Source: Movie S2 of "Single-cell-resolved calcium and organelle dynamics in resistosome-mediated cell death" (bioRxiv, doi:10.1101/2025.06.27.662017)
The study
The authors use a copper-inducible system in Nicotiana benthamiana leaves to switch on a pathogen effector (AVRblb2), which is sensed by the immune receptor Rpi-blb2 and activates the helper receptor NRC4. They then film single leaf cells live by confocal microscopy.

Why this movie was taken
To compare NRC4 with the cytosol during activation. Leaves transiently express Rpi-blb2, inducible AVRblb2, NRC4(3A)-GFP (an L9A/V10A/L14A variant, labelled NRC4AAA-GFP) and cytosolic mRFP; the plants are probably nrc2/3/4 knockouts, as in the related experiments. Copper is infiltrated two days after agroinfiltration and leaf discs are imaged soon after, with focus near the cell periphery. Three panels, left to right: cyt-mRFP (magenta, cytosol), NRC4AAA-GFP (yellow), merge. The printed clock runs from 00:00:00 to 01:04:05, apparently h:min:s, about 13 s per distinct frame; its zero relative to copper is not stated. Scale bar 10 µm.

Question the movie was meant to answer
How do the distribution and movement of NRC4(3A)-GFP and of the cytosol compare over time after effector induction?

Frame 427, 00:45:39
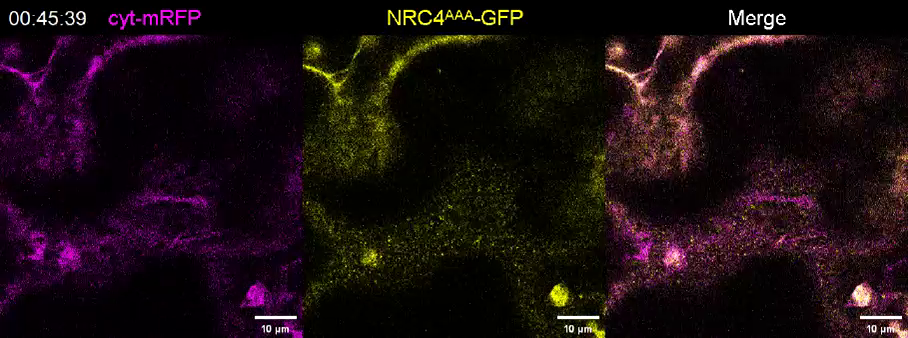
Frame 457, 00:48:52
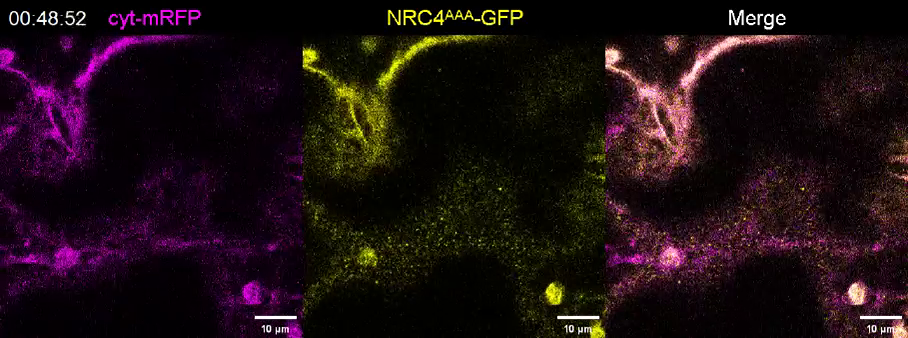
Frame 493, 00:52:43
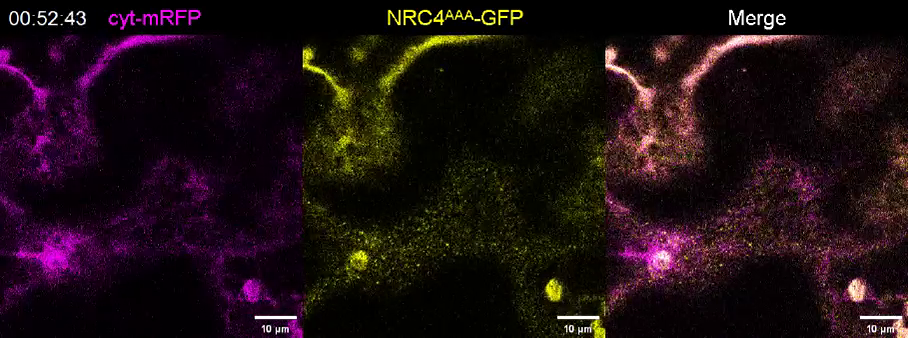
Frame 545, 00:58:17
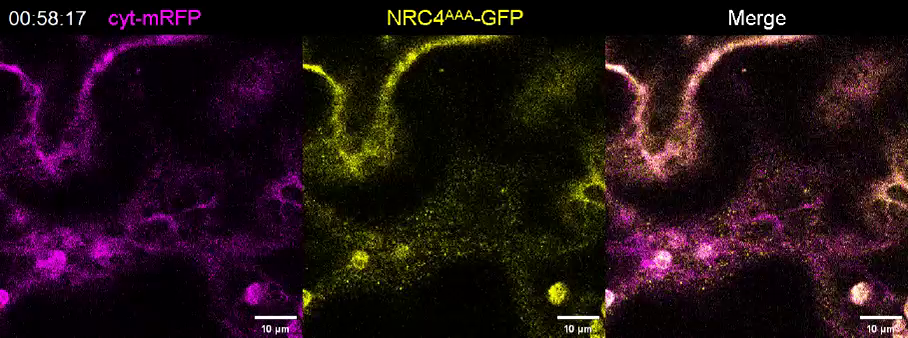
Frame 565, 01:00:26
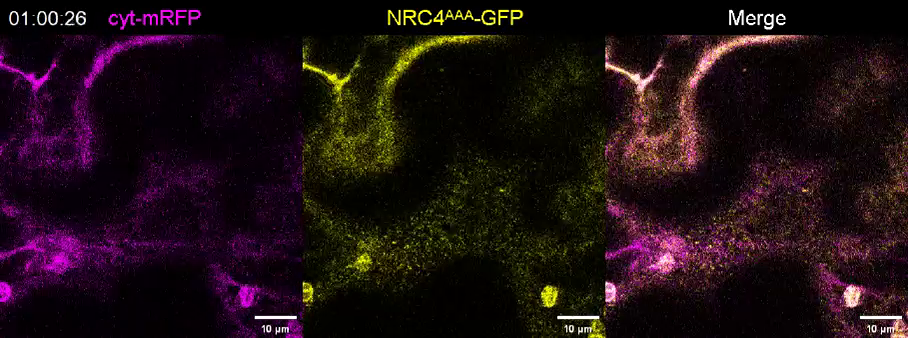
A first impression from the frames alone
The left lobe may leave NRC4 behind when its cytosol clears, so this cell may also be recruiting receptor, but diffusely. Seen: in several late frames mRFP draws into a ring, V or side bands, while the cleared centre keeps a faint signal biased toward NRC4. This seems clearest at 01:02:09, where mRFP shows a hole and NRC4 fills the lobe more evenly. Cleared pockets around 00:19 look emptier in both markers. This qualifies the notes' conclusion that NRC4 there stays mostly soluble. Inference: activated receptor may first coat the plasma membrane evenly or as clusters too small to resolve, with dots as a later or dose-dependent stage. Alternatives are mRFP bleaching, out-of-focus haze and different noise in the two channels.

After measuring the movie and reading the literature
Receptor may coat the membrane before dots appear
In one plant cell without dots, late in the film the immune receptor stays slightly but measurably behind when the surrounding cytosol moves away, which fits an even membrane coat but could also come from a small change in focus.

In this movie one leaf cell, the lower one, gathers NRC4(3A)-GFP into fixed dots, while its left-hand neighbour never shows obvious dots. The first reader suspected that the left cell recruits receptor too, but evenly, because NRC4 seems to linger where cytosol clears.

Three tests that would decide this, a membrane marker, z-stacks and an uninduced control, do not exist for this movie. What can be said concerns one cell.

The pixels partly bear the observation out. In frame 581 the cleared blocks hold 34 % of the brighter blocks' mRFP but 57 % of their NRC4; frame 545 is moderate and 376, 411, 462 and 479 are marginal. Over all frames the NRC4 excess in cleared blocks is smallest at mid-movie (+0.011) and grows to +0.035 and then +0.089 in the last 14 minutes. The noise-corrected intercept goes from 9 % to 23 % of NRC4. The general yellow shift is shared by all regions.

Several results speak against reading this as a membrane coat. The lobe had the same bias in the first minutes. The change in fractional intercept is not significantly larger than in the upper-right cell. The bias goes along with crude focus and shape proxies, though more strongly with time. Movie S4 shows larger values before activation.

Others favour it. The excess is smooth, lobe-shaped and runs along the edge. A fine NRC4 texture not shared with mRFP appears only late, 0.31-0.43 against 0.06-0.25 before, after drift correction. In the one dotted 3A cell the intercept rises by 13-19 min, while dots become fully reproducible only at about 30 min. In S4, 3 of 3 regions rise at activation, one of them almost without texture. Noise, saturation, a fixed display offset and simple bleaching are poor explanations.

The idea is in the source paper: NRC4-GFP enriches at the membrane with calcium onset and only later coalesces into puncta (Fig. 3D; Fig. S5D). It also shows that cells acquire 3A dots at different times (Fig. 1G). It does not measure this cell; Fig. S3B treats a dotted region. Earlier papers show helper receptors at the plasma membrane and in puncta, without a diffuse stage in time in the passages read.

Verdict: a real but modest late signal in one cell. A further case of the authors' own pre-puncta stage is slightly ahead of a focus change, and the movie cannot decide between them.

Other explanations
Change of focus or cell shape, with the two colours sampling slightly different depths (about 38 %). For: ~10 px lateral drift early and ~3 px late; same bias at the start; correlation with edge width and core/bottom mRFP; background falls early and creeps up late (mRFP 11.7, about 5, 6.9). Against: time is the stronger correlate and the mRFP-independent texture is absent early but present late. The proxies are crude (fixed sampling lines under drift).
mRFP bleaching or rising NRC4-GFP as sole cause (about 8 %): explains the general ratio and slope rise, but a pure gain change leaves the fractional intercept and hole/rim bias unchanged.
Out-of-focus haze or display offset (about 7 %): a fixed mRFP offset of ~13 levels would give the upper-right cell an intercept near 12, it shows about 4 (inference); haze outside the wall is mRFP-biased, the wrong sign.
NRC4 on ER, tonoplast or in slow cortical complexes (about 5 %): not tested.

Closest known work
Nearest is the source preprint itself (10.1101/2025.06.27.662017, no PMC id; opened): NRC4-GFP enriches on the membrane before puncta, seen edge-on with RCaMP. Left as new: at most the same stage in the 3A variant, seen face-on against cytosol, in one dot-free cell.
PMC9975940 (opened): activated NRC2(EEE)-GFP goes from cytoplasm to plasma-membrane puncta, with fractionation; no diffuse stage in time in the passages read.
PMC10410763 (opened): helper NLRs, mainly NRG1, on the plasma membrane before activation and further enriched and concentrated after; cites NRC4 puncta; no cytosol-against-membrane time course in the passages read.
PMC9975942 and PMC11524475 (not opened, abstracts): NRC oligomerization, biochemical/structural.

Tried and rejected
Edge displacement between channels: sub-pixel changes without a consistent trend. Vacuole-gap residual as a test of vacuolar GFP or haze: contaminated by strands and plastids. Lower-right edge cell as control: plastids and strands dominate, intercept falls. Registration on the lower cell's own dots failed in early windows, so edge drift was used. The background-intensity regression in a check is void: the stored stacks were already background-subtracted, so that proxy was zero; its numbers are not used. S4 after collapse gives meaningless negative values. Channel timing lag: symmetric at +/-1 and +/-2 frames.

